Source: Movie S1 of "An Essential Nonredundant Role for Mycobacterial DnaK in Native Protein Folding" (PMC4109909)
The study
The authors examine what the HSP70 chaperone DnaK does in Mycobacterium smegmatis, a rod-shaped model mycobacterium, using gene deletion and depletion, protein fractionation and live imaging of fluorescently tagged proteins.

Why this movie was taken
It is part of the basic description of where DnaK is in cells without added stress. Strain MGM6003 carries DnaK fused at its C-terminus to the yellow fluorescent protein mCitrine, at the native chromosomal locus, as the only copy of DnaK in the cell. Single panel: the YFP channel (yellow, DnaK-mCitrine; 250 ms exposure) is overlaid on DIC (grey, cell outlines). Live cells on an LB-based agarose pad at 37°C, wide-field microscope, 100× oil objective. One image every 20 min for 10 h 40 min (33 frames), played at 3 frames per second. No clock or scale bar is visible in the first and last frames; the pixel size is not given.

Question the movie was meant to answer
How is DnaK distributed within living cells, and does its distribution change or stay the same over time?

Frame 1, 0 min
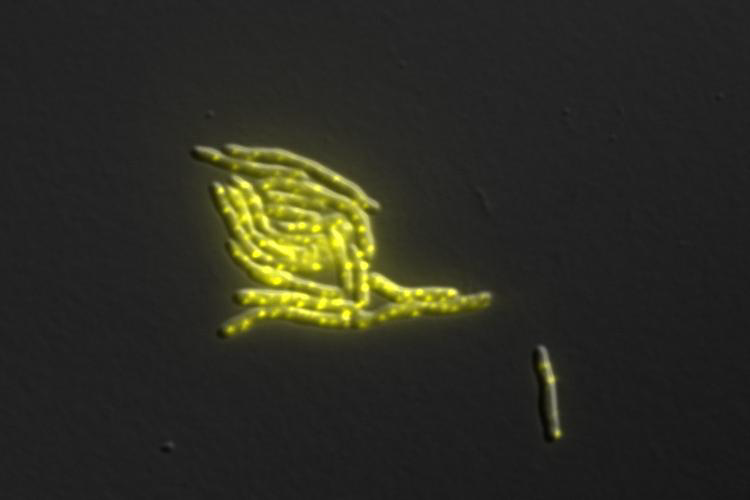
DnaK is the HSP70 chaperone of these rods. In work on HSP70s generally, it uses ATP to bind and release exposed hydrophobic stretches of unfolded proteins, with DnaJ delivering clients and GrpE resetting the nucleotide, so new proteins fold and damaged ones stay soluble. Because every DnaK molecule here carries mCitrine and is made from the native locus, the signal should report the whole cellular pool. Mycobacteria are known to elongate from their poles and divide asymmetrically, so the movie can test whether DnaK stays evenly spread, gathers at sites, or is shared unequally as cells grow.

At the start, a microcolony of closely packed rods, probably descended from a few cells, lies beside one solitary cell. DnaK already occupies two pools: a diffuse cytoplasmic haze and several discrete foci per cell, spaced along the length rather than confined to the poles. The solitary rod has a weaker haze and only a few foci, one at a cell end, so cells differ in DnaK content or state; the colony's brighter centre partly reflects out-of-focus light from neighbours. The foci could be DnaK on client proteins or small aggregates without added stress, or partly a tag effect; one frame cannot show whether they persist or move.

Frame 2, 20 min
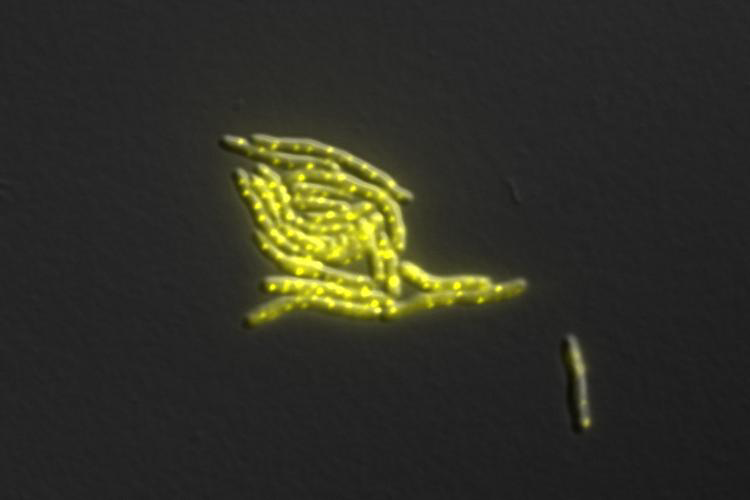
DnaK keeps its two-pool arrangement, a diffuse haze plus several foci per cell, but the foci are rearranged within it. In the outermost rod of the colony, where few spots stood out before, DnaK now forms a row of fairly evenly spaced foci along the cell body. Few foci elsewhere can be matched confidently to earlier ones. They have therefore moved, or dissolved and re-formed, within 20 min; a small focus change could also sharpen some. That favours mobile or exchanging assemblies, perhaps DnaK cycling on clients, over aggregates anchored in place, though small aggregates that drift would look similar.

The colony is growing slowly: its long lower rods span a few percent more length, with no clear new division. Several outer tips are free of foci, so DnaK is not concentrating at those poles. The solitary rod has barely lengthened and stays dim, with a weaker focus still at one end, consistent with a less active cell.

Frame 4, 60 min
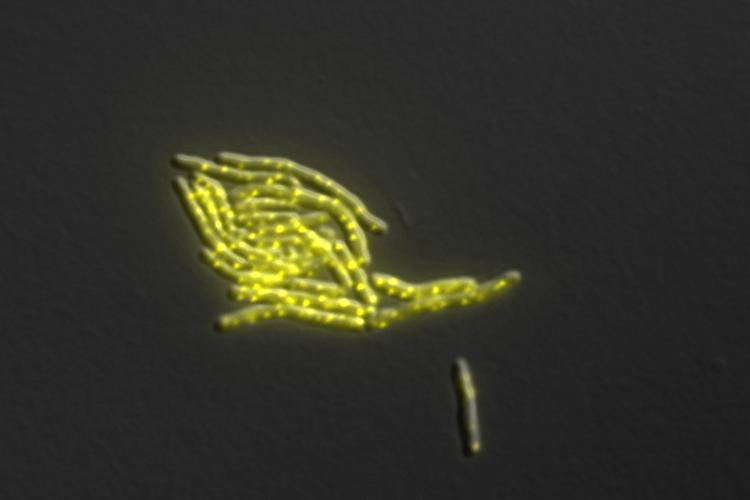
DnaK keeps both pools, haze and foci, for a full hour while many foci keep changing places. In the outermost long rod, the row of foci at 20 min becomes a different pattern at 40 min, with several near one end, and is spread along the body again by 60 min. Rearrangement without net build-up at midcell supports mobile or turning-over assemblies, probably DnaK on changing clients. At 20-min spacing, drifting small aggregates remain possible. A focus lies just behind this rod's advancing tip, faintly at 40 min and distinctly at 60 min, so a growing end does not exclude DnaK.

Growth continues, with that rod about 7% longer than at 20 min, and a first cell separates. By 40 min a gap parts the rod just above the two lower ones, which only narrowed there at 20 min, and DnaK lies on both sides. Between 40 and 60 min the whole colony slides about two-thirds of a rod length past the solitary rod and nearby debris, which move together, and its span jumps by about 8%. The inner rods' shift in that step is therefore probably mechanical slip more than growth, and it hides the gap. The solitary rod does not measurably lengthen and keeps its dim haze and end focus.

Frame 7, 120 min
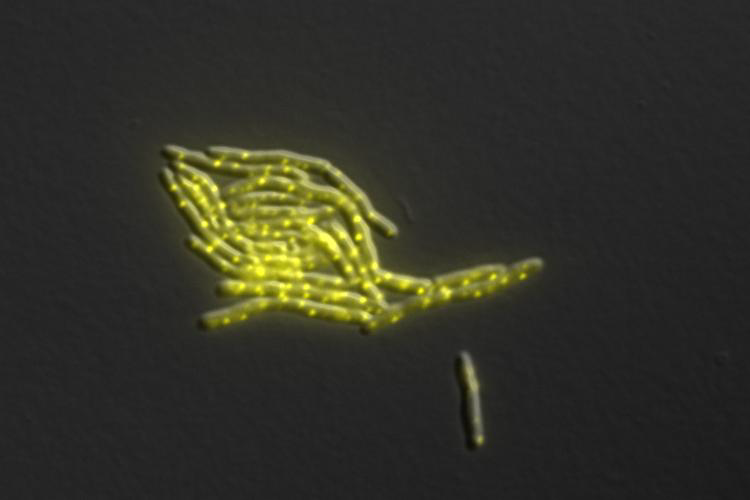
DnaK is still split between haze and foci after two hours, while the cells around it grow and separate. Foci along the lower rods are redistributed at each 20-min step, but not every focus is fleeting: one lies just behind the upper outer rod's advancing tip at 60, 80, 100 and 120 min. Many foci elsewhere have no relation to a tip, so DnaK does not specifically mark where the envelope is built, yet a growing end can carry a focus for an hour.

The upper outer rod spans about 14% more length than at 60 min, and the arm of cells reaches further toward the solitary rod. In the arm's upper rod, a shallow bend at 60 min becomes a clear gap by 100 min, with foci in both halves, so DnaK is shared along the cell rather than left on one side. A tip also starts to emerge beneath the lower outer rod by 100-120 min.

The solitary rod makes a useful contrast: it does not measurably lengthen, and its end focus stays in place throughout. A persistent client or small aggregate could be lodged at that pole, but one cell cannot establish this.

Haze across the colony weakens slightly. The solitary rod, which cannot dilute its DnaK by growth, dims by a similar few percent, so bleaching may be enough and DnaK synthesis need not have fallen.

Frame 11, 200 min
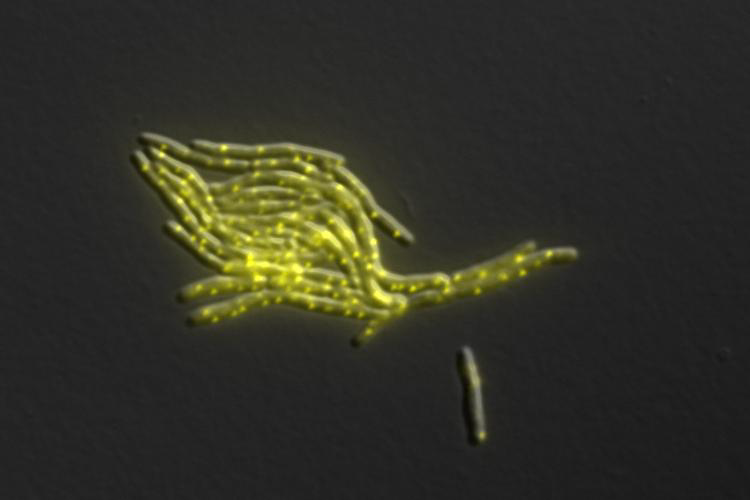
Division continues at the colony's upper edge, and DnaK passes to both sides of each split. The upper outer rod, only bent at 120 min, shows a notch at 140 min and two offset ends by 160 min, and the ends then slide past each other. This resembles the snapping separation known in mycobacteria, where the outer wall ruptures within about 20 ms after septation (PMC4999543), so cytokinesis itself probably came earlier. Both daughters carry haze and several foci, and neither new pole keeps a bright one by 200 min. By then the rod just beneath also shows a gap, its halves still in line and foci on both sides. Sharing therefore looks distributed rather than all-or-none, though equality cannot be measured here.

Elongation also spreads the colony by roughly a sixth, splays a second tip from the arm and lengthens the tip below the lower rods. Many foci keep rearranging, consistent with DnaK on mobile or changing clients. The focus behind the upper outer rod's advancing tip remains close to it through 180 min and lies a little further back at 200 min, so that end carries DnaK for two hours without gathering a growing cap. The solitary rod neither grows nor loses its end focus.

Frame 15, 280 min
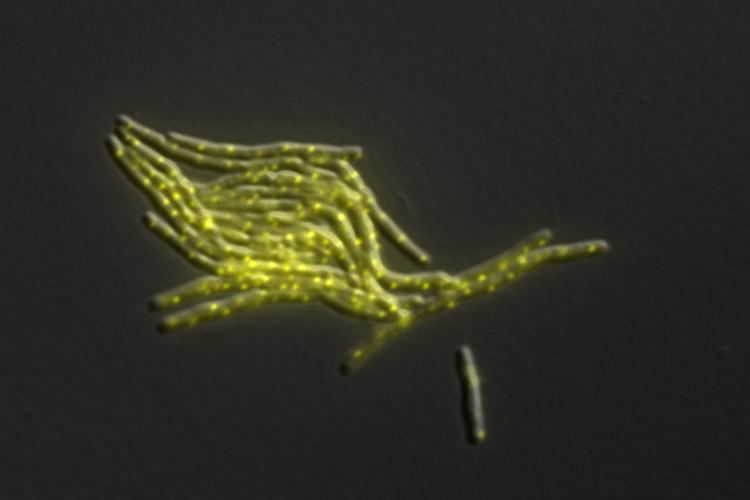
Division is followed by renewed elongation, and DnaK stays distributed along the growing daughters. Both daughters of the upper outer rod lengthen by roughly 25-30% in 80 min and slide further past each other. DnaK is essential in M. smegmatis (PMC8092207) and has no untagged copy here, so such steady growth argues that DnaK-mCitrine supports chaperone function and that visible foci are compatible with growth.

Some foci are long-lived. In the upper daughter, one can be followed from 160 to 280 min at a nearly constant distance behind the outer tip, carried along as the cell extends, and a second recurs further back, while others appear and disappear, including near the newer end. Long-lived and short-lived foci thus share one cytoplasm, perhaps slow-clearing clients or small aggregates beside DnaK on brief clients.

Inside the colony, a notch appears in the rod just beneath the upper edge from about 240 min. Rods bow outward at the colony's lower edge, probably buckling under growth pressure. The bright patch above them weakens, which changing cell overlap, dilution or bleaching could explain. The solitary rod remains arrested with its end focus.

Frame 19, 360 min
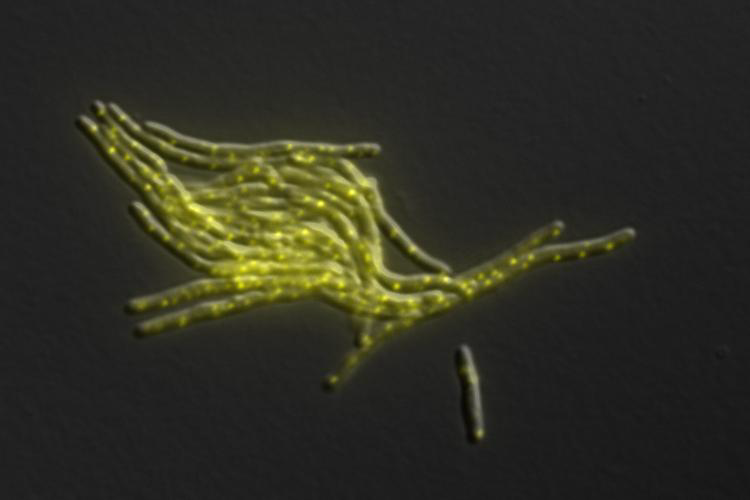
Rods inside the colony are now separating too, and DnaK keeps its two pools through it. In a rod just beneath the upper edge, a notch still present at 280-300 min gives way by 320 min to a sharply angled, freed end, probably another snapping separation. A DnaK focus lies at that end at 320 and 340 min and is still within about one cell width of it at 360 min, so a new pole can carry a focus for at least 40 min.

Polar growth pushes the tips outward, widening the colony by about a tenth. A new tip emerges at the lower edge by 320 min, either from division or from a buried cell forced out.

Foci in the two lower rods are redistributed at each step. In the upper-edge rod, by contrast, one focus recurs near the free end from 300 min onward, and another holds its place on the pad far inside the rod from 300 to 360 min, shifting by less than half a cell width. Mobile and longer-lasting assemblies therefore coexist in growing cells. The solitary rod remains unchanged.

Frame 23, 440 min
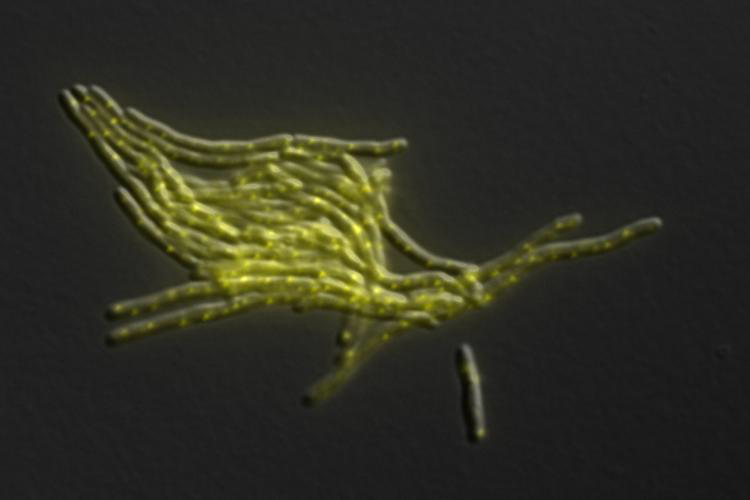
Another round of division is under way, and one DnaK focus sits where it happens. The rod along the upper edge, smooth at 360 min, develops a notch by 380 min that persists to 440 min, probably as the outer wall parts over a finished septum. Its halves stay nearly end to end, like the rapid 'straight' separations also described in M. smegmatis (PMC4999543). The rod is the upper daughter from the 140-160 min split, so about 220-240 min separate the two events. New ends also appear in the arm by 400 min, and just beneath the upper edge and below the lower rods by 440 min.

The focus that has held its place since about 300 min proves to lie within half a cell width of the notch, on its inner side. It was thus there some 80 min before the notch opened, stays at the new pole through 420 min and is faint by 440 min. Elsewhere, septal wall synthesis condenses about 160 min before visible separation in this species (PMC3438161) and FtsZ co-purifies with DnaK (PMC8092207), so DnaK may be working at the septum; an aggregate lodged there by chance would look the same.

Polar growth widens the colony by roughly 8%. Foci dim across many rods, probably through bleaching or focus; the lower tip clearly blurs. The solitary rod is unchanged.

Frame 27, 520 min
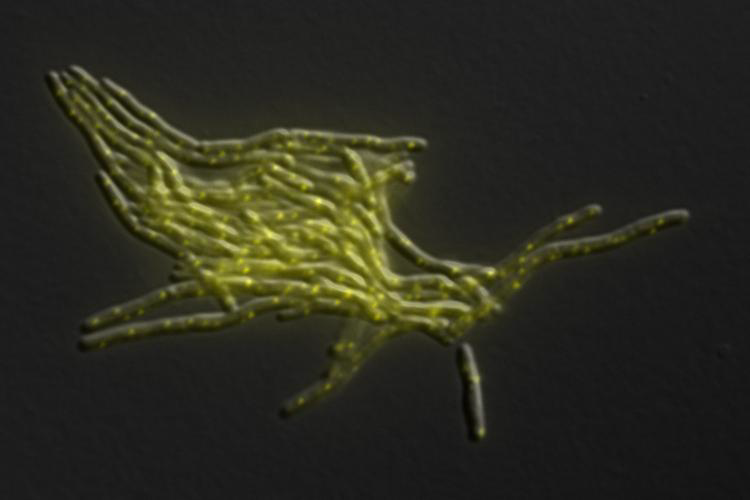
DnaK stays in haze and foci as the colony keeps growing, and the separating cells go on elongating with foci on both sides. The outer half of the upper-edge rod lengthens by roughly a quarter, still nearly end to end with its partner. The other half, smooth at 440 min, shows a sharp angle with a dark cleft at 460 min that persists to 520 min, most probably a further separation. Coming only 80 min after the first notch, it suggests that this long rod already held more than one septum. No focus stays at the new cleft, and foci near the outer tip change from step to step, so a lasting focus is not a rule for every division site.

Between the two lower rods, a cell end emerges at 460 min, touches the lower rod by 480 min and then swings further across, probably freed by snapping or pushed out by elongating neighbours. The bright patch there thins as cells spread, supporting overlap as much of its earlier cause, though bleaching adds to the general dimming.

The colony widens by about 7%, and one tip comes close to the solitary rod, which still neither grows nor loses its end focus. Its neighbours' growth on the same agar argues that this arrest is cell-intrinsic rather than due to the medium.

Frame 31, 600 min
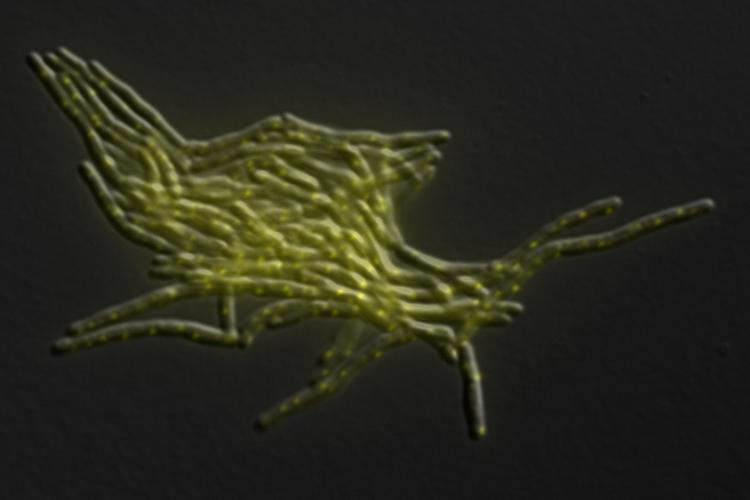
The lower rod of the outer pair separates within one 20-min interval, and DnaK is present on both sides. It is smooth at 520 min, but by 540 min it bends sharply into a V whose halves still meet at the hinge through 600 min. Such speed and a remaining hinge fit snapping of the outer wall over a finished septum, as in other work on this species (PMC4999543). The cell end that swung across from above now abuts the hinge, so its push may have helped, or it may simply have been dragged into place. Foci continue along both halves, some near the hinge by 580-600 min, but none held this site steadily beforehand or accumulates there now.

Polar growth widens the colony by about 7%. The upper-edge rod's outer half lengthens by roughly a sixth, and its notch opens into a clear angle. Colony signal dims by about 14%, and the non-growing solitary rod dims by a similar share, so bleaching can explain it and fading foci do not prove DnaK release.

A colony tip touches the solitary rod from about 540 min, but that rod still does not grow. Its off-centre focus, in the third nearest the colony, also stays put, so persistence there is not confined to the pole.

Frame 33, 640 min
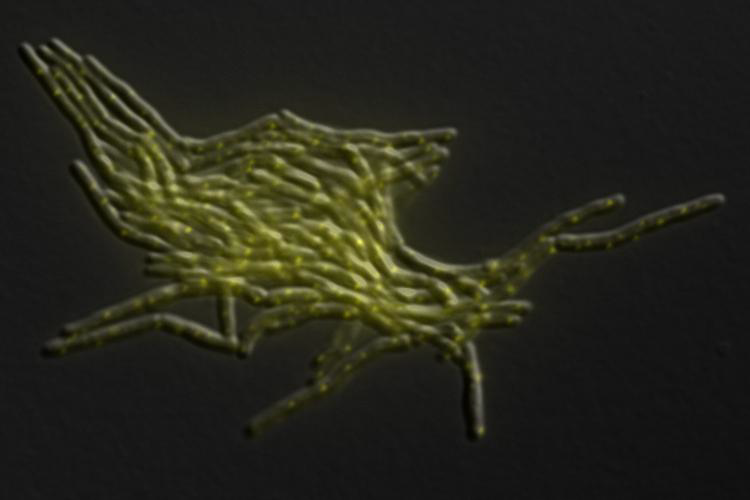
Two more cells separate as the movie ends, and DnaK stays in haze and foci on both sides of each split. The upper of the two lower rods, continuous at 600 min, has two offset ends by 620 min. The outermost rod of the arm, still joined at 620 min, swings its inner end free by 640 min. Both changes fit snapping over septa finished earlier. Foci lie close to the arm's break but do not form a bright cap on the new pole. The lower rod gains a sharp kink by 640 min, either another separation or buckling against its hinged neighbour.

Polar growth widens the colony by about 3%. The solitary rod neither grows nor loses its off-centre and end foci, although its signal has fallen to about half since the start. Because it cannot dilute its DnaK by growth, bleaching probably accounts for that. The colony's total signal ends close to its starting level while its area has roughly doubled, so the growing cells must have kept making DnaK.

Over the whole movie, the two-pool pattern persists while many individual foci change and some last for an hour or more. That suggests a steady state of mobile or exchanging DnaK assemblies alongside longer-lived ones, though their clients, and any tag effect, remain unresolved.

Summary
DnaK, an HSP70 chaperone, is known from other work to bind and release unfolded protein using ATP, and it is essential in *M. smegmatis* (PMC8092207). Throughout these 640 min, DnaK-mCitrine occupied two pools: a diffuse cytoplasmic haze and several foci along each rod. In growing cells, many foci changed arrangement between 20-min frames, while some lasted: one behind a growing tip at 60-180 min, one carried along a daughter at 160-280 min, and one at a future division site at about 300-420 min. This fits DnaK exchanging on changing clients alongside slower-clearing assemblies, though client binding was not shown.

The cells elongated, and the colony's overall span more than doubled. Cells separated from early on: by 40 min above the lower rods, by 100 min in the arm, at 140-160, 320, 380 and 460 min at or beneath the upper edge, into a sharp V at 540 min, and again at 620-640 min. The abrupt bends suggest snapping of the outer wall after septation. Haze and foci lay on both sides. A solitary rod never grew and kept an off-centre and an end focus. Its signal halved without growth, so bleaching probably explains most of the dimming. The colony's total signal ended near its starting level while its area doubled, so DnaK synthesis continued.

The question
The movie answers this partly. It clearly shows that DnaK is neither uniform nor confined to poles or midcell: haze and multiple foci appear at 0 min and persist at 120, 280, 520 and 640 min. The overall pattern is stable, but many individual foci are not fixed; the outer rods at 0-60 min show this best. Foci on both sides of separations at 100, 160, 540 and 640 min suggest distributed inheritance.

Twenty-minute sampling cannot distinguish moving foci from dissolving and re-forming ones. Crowding and bleaching prevent measurement of DnaK amount per cell or equal sharing, and the movie cannot identify what the foci contain or exclude a tag effect.

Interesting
1. The non-growing solitary rod keeps its foci in place for 640 min. Low metabolism may slow client turnover or make the cytoplasm less fluid, but arrest is not required: in the paper's movie of the same strain leaving stationary phase, a large polar focus stays put for hours while its cell grows from the other end. The solitary rod may thus carry old aggregates. I am sure of the persistence, but it rests on one cell. Track many arrested cells with a viability or ATP reporter and measure FRAP of their foci.

2. Long-lived and changing foci coexist within growing cells, perhaps separating small aggregates from brief client encounters. Confidence is moderate, since different foci can revisit one site. Image every few seconds, with a ClpB or aggregate marker and a monomeric-tag control.

3. In the upper-edge rod, a focus held the future division site for about 80 min before the notch at 380 min and stayed at the new pole until 420 min. In this species septal wall synthesis precedes visible separation by about 160 min (PMC3438161), and FtsZ co-purifies with DnaK (PMC8092207), so DnaK may serve septal proteins. Confidence is low to moderate: the V at 540 min had no such lasting focus. Co-image FtsZ or Wag31 and compare focus frequency there with randomized positions.

